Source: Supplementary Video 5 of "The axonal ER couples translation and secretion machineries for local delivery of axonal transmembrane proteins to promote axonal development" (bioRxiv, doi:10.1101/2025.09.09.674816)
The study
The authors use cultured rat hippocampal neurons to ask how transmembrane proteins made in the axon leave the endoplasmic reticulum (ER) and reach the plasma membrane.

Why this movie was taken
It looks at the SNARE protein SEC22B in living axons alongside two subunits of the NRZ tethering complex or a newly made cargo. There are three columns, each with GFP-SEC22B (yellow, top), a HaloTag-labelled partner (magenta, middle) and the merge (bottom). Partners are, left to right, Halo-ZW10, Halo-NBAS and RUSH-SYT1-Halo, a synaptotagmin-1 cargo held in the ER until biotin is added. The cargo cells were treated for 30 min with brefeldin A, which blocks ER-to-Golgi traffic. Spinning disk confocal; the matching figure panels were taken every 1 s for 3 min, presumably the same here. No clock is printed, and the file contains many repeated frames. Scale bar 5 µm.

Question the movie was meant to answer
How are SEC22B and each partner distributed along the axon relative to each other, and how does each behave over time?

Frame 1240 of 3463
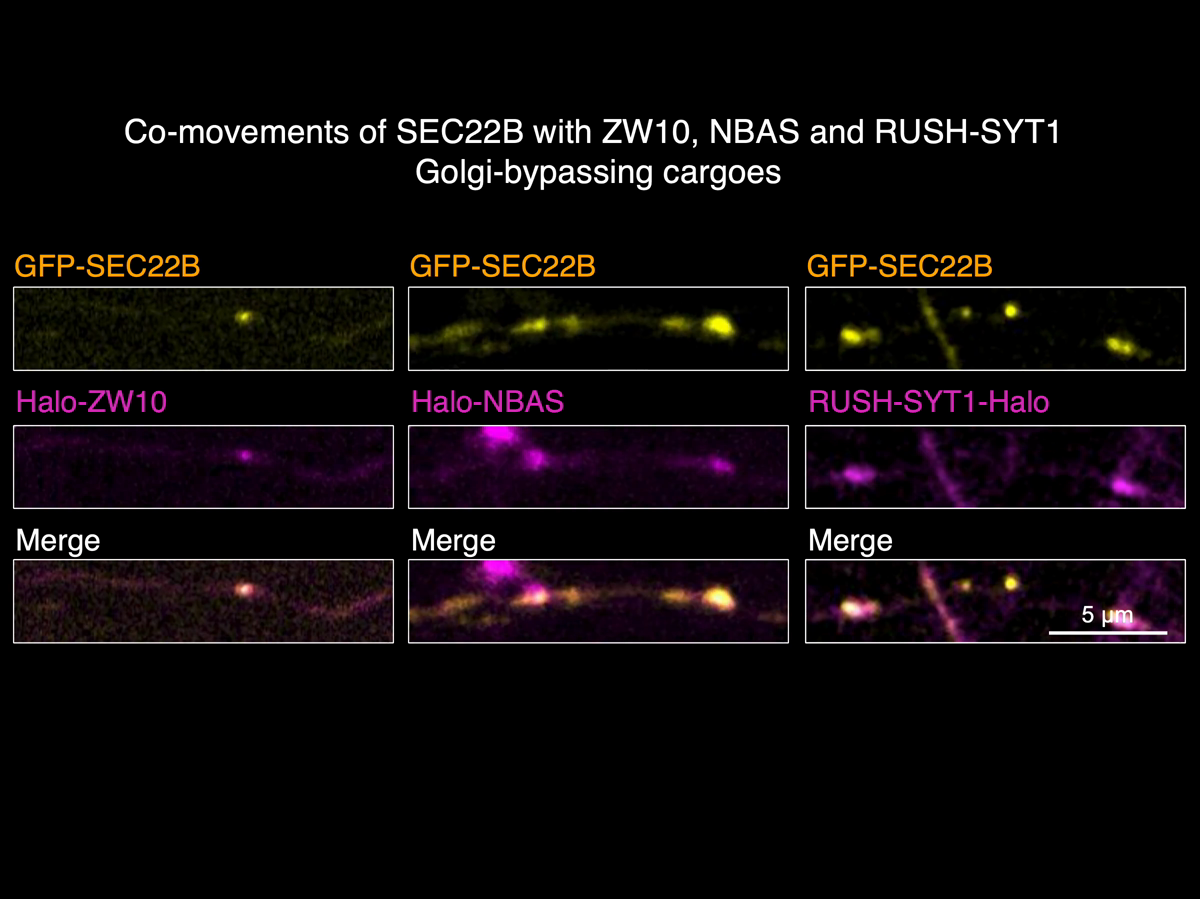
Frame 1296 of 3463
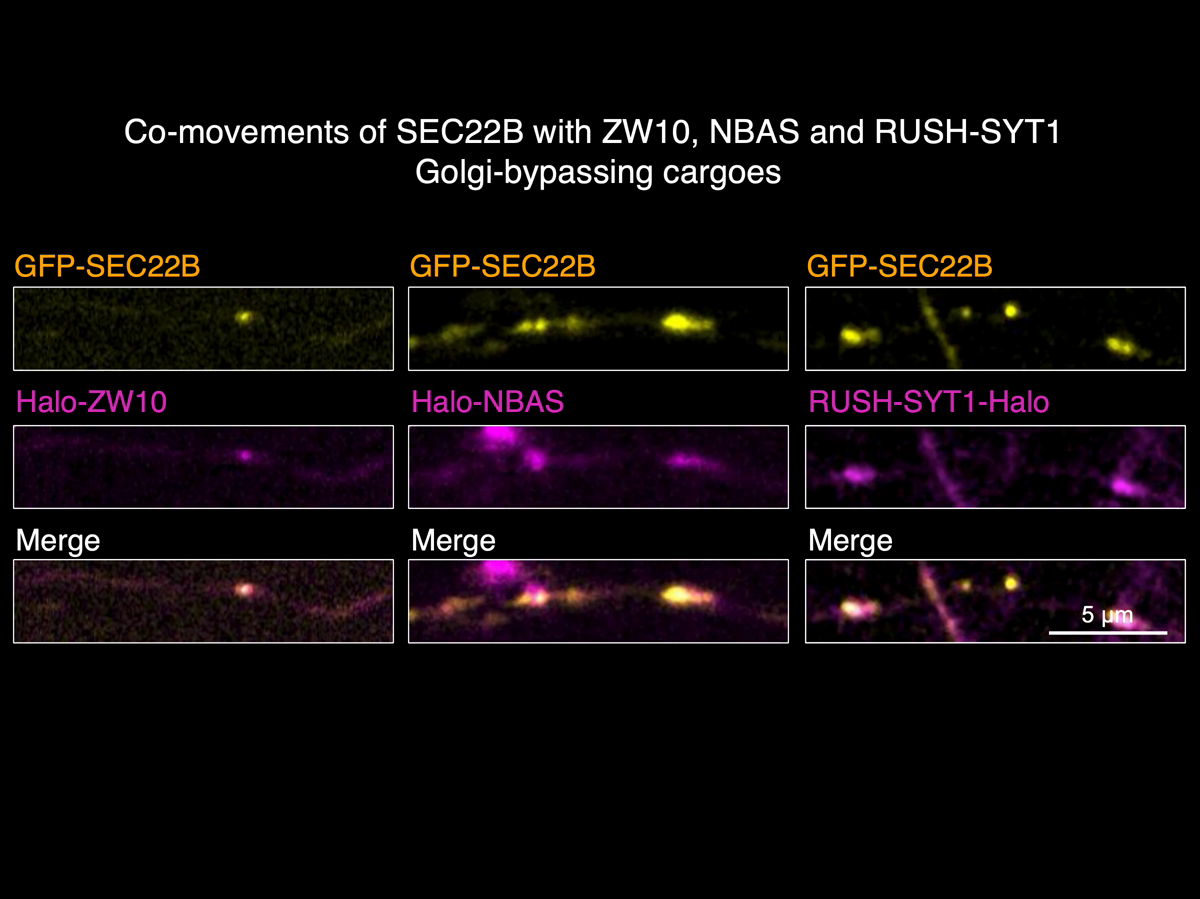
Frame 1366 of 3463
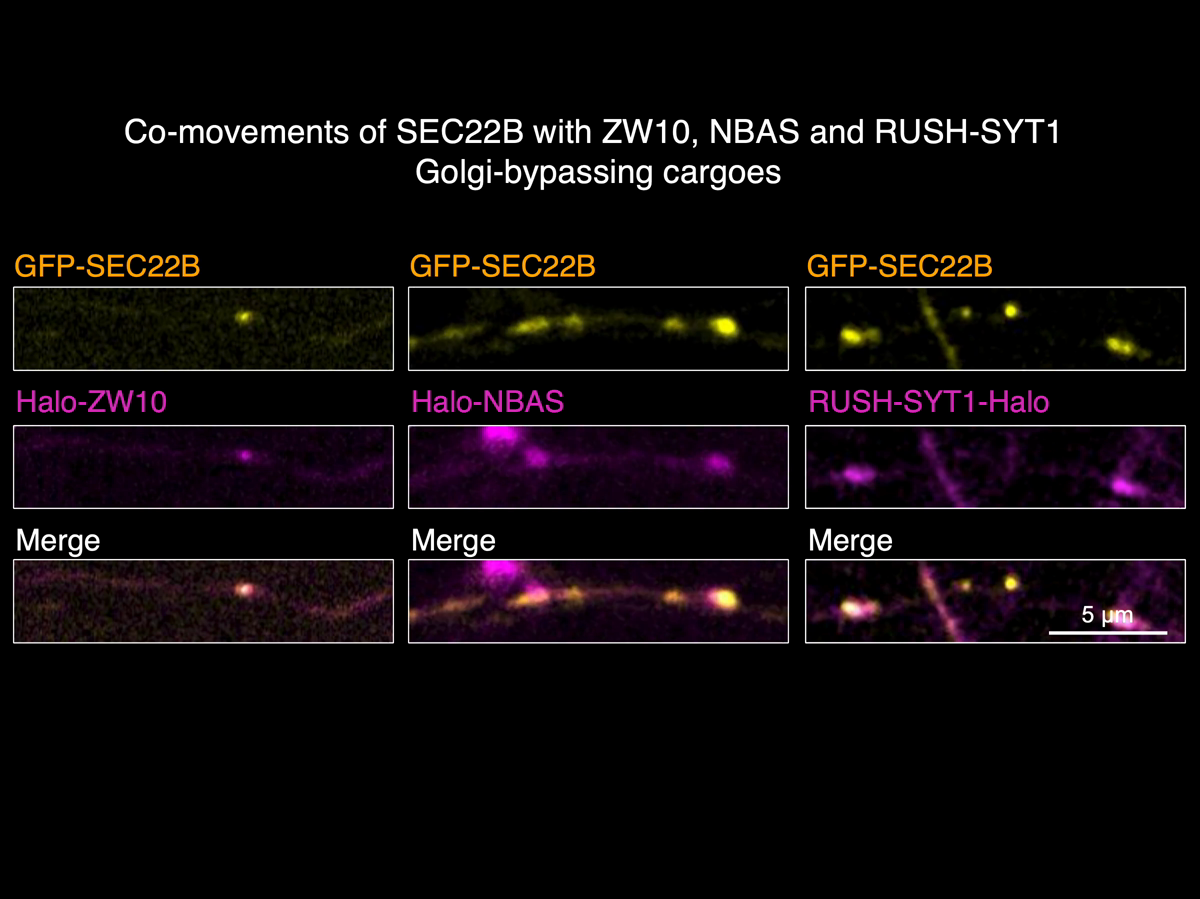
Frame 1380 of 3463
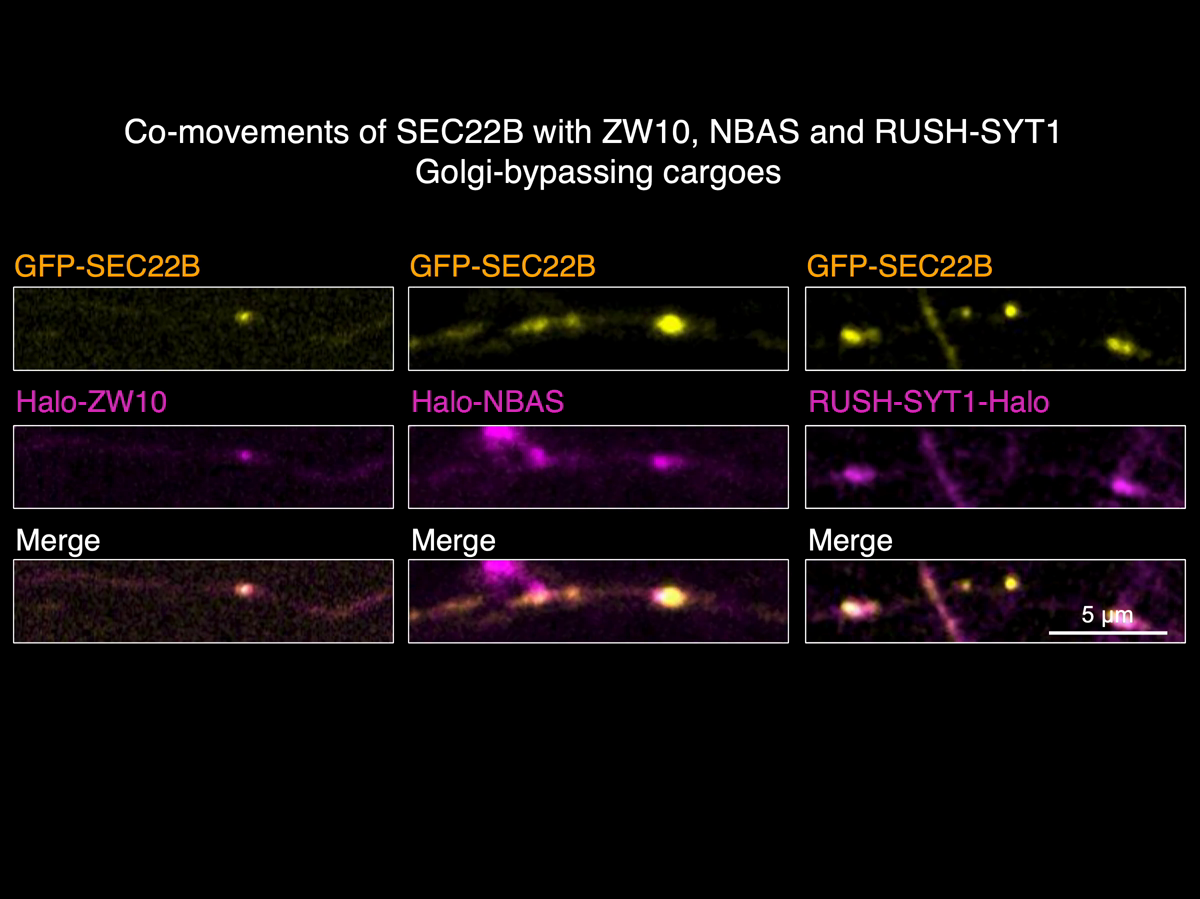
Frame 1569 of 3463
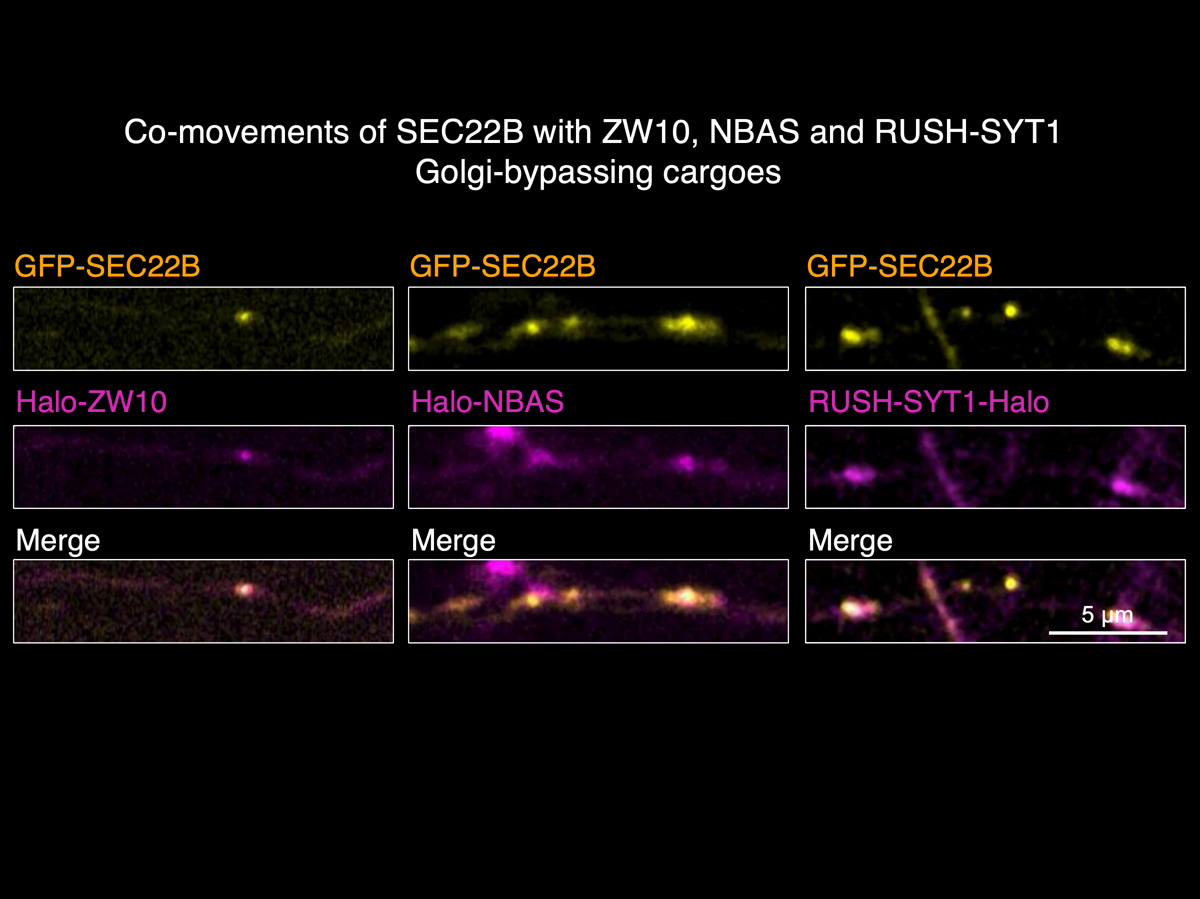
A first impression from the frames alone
One SEC22B–NBAS carrier returns repeatedly to the same NBAS-poor SEC22B spot and leaves it behind intact. Seen: the carrier reaches or passes the resident spot several times (1296, 1380, 1611, 1968, about 2075, and once more before 2388). It withdraws about 1.5–3 µm between visits, and the spot reappears in place with little NBAS (1366, 2136, 2388). Known: in other cells NRZ captures vesicles at the ER before SNARE fusion. Inference: repeated return with little visible NBAS transfer could be reversible docking, kiss-and-run exchange, or a local microtubule feature that stops carriers. A tether-bearing membrane that keeps probing a SNARE-rich site without lasting merger is not explained by the background.

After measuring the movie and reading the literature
Axon carrier shuttles past a fixed SNARE spot
In one axon, one bright particle carrying SEC22B and NBAS shuttles over about 3.4 µm and crosses a fixed SEC22B spot several times without visibly adding to it, but it does not stop on the spot more than chance shuttling would, so docking there is not supported by the film, nor ruled out.

The decisive tests for docking, an exit-site marker in the same axon and photoactivated SEC22B on the carrier, cannot be done with this film. The test that could be run, time spent at the spot, did not support docking. It rests on one carrier in one axon.

Supplementary Video 5 shows GFP-SEC22B with Halo-NBAS in a rat hippocampal axon. The first reader proposed that a carrier keeps returning to a fixed SEC22B spot as if probing it.

The shuttling is real. This column plays only between about frames 1213 and 2299, about one second per image. The carrier covers about 3.4 µm, crosses the spot leftward four times and twice comes up to its right flank. The spot is visible in six of six periods with the carrier far right, without lasting NBAS gain. Its SEC22B stays level through image 131 and ends 20-25% lower. Two details fail: frame 2388 is a held image beside a restarted merge, and a second, dimmer NBAS-positive body moves on its own in the right half for about 90 seconds.

Located by NBAS, the carrier is within 0.3 µm of the spot in 27 of 178 images, 15%, against 19% for walks built from its own shuffled steps, and never for more than three images together. At 0.5 µm it is 22% against 31-32%. Against this reading, it is within 0.85 µm in 63% of images, once for 34 in a row; that is still not above chance (51-56%, p=0.23-0.34). It is most often seen about 0.6 µm past the spot, but after correction for searching that is only p=0.06-0.16, so no preferred stop is claimed anywhere.

Other columns show that stops need no resident spot. One RUSH-SYT1 carrier returns three times to a place where SEC22B is nearly absent when it is away (22 against 197 grey levels). One ZW10 carrier stops at three places, all at background when it has left. These are different axons.

The simplest reading is confined transport past a bystander spot. What confines it is untested. Axonal vesicles are known to pause and sometimes reverse at microtubule ends (PMC7873188), and yeast ERGIC is known to touch and leave exit sites (PMC10950332). Edge contact, or transfer of under roughly 5-10% of the carrier's NBAS, would go unseen.

The paper states short-range bidirectional co-movement, and Fig. 5b shows this carrier's first shuttles with the spot unmentioned. Fig. 3 places SEC22B and NBAS near SEC23A in still images. What is added is small. Many axons with SEC22B, NBAS, SEC23A and a microtubule-end marker would be needed.

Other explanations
1. Reversible docking or hug-and-kiss at an ER exit site, with exchange too small to see (about 15%). For: repeated approach, long stays close by, no lasting merger. Against: no excess time and only brief stays on the spot itself. Needed tests, not possible here: SEC23A marker in the same axon, photoactivated SEC22B on the carrier.
2. A continuous ER or tubular membrane deforming, with bright lumps sliding along it (about 15%). For: faint continuous SEC22B shaft; a second broad body that sometimes bridges to the right end; SEC22B is an ER SNARE. Against: the bright body keeps its identity while moving up to 1.7 µm between images.
3. Overlap, drift or frame reuse (about 5%). Fixed spots drift only a few pixels and the GFP-NBAS offset is under 1 px, against 80 px of travel. Frame reuse explains only the 2388 view and the short freeze.

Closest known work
Nearest: PMC10950332 (opened at passages): yeast ERGIC approaches ER exit sites, stays 2-3 s and leaves. Same: repeated approach without merger. Differs: yeast, exit-site marker present; here no marker and no excess time on the spot.
PMC7873188 (opened at passages): synaptic vesicle precursors in C. elegans axons pause and sometimes reverse at fixed places taken as microtubule ends. Same: fixed stops, reversals; differs in cargo, and reversal there is a minor outcome.
PMC5851698 (opened at passages): NRZ is needed to recruit ERGIC membranes to exit sites for collagen export. Same proteins; other cells, no repeated visits in the passages read.
PMC7322076 (search opening only): capture and release of exit sites by Golgi stacks in plants.
Left as new: only the description, in one axon, of a SEC22B/NBAS carrier crossing a fixed SEC22B spot without visible NBAS gain.

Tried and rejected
My first version claimed a preferred stop 0.6 µm past the spot (p=0.01). With correlated steps and a search over all positions it is p=0.06-0.16, so the claim is withdrawn. The independent GFP fit (5% on the spot, 51% at x=243) is biased because the resident term can absorb the carrier on the spot, so NBAS position is used. In the left half NBAS was searched only at x=225-275 to avoid the second body. Three-peak fitting of the resident's brightness was unreliable (579 to 2870), so it was read only with the carrier far right. An automatic turning-point count failed through a coding fault. A swelling as the cause of confinement: no clear widening. No bleach correction: the neighbouring fixed SEC22B spot did not dim steadily, so the late 20-25% loss may be bleaching or real.

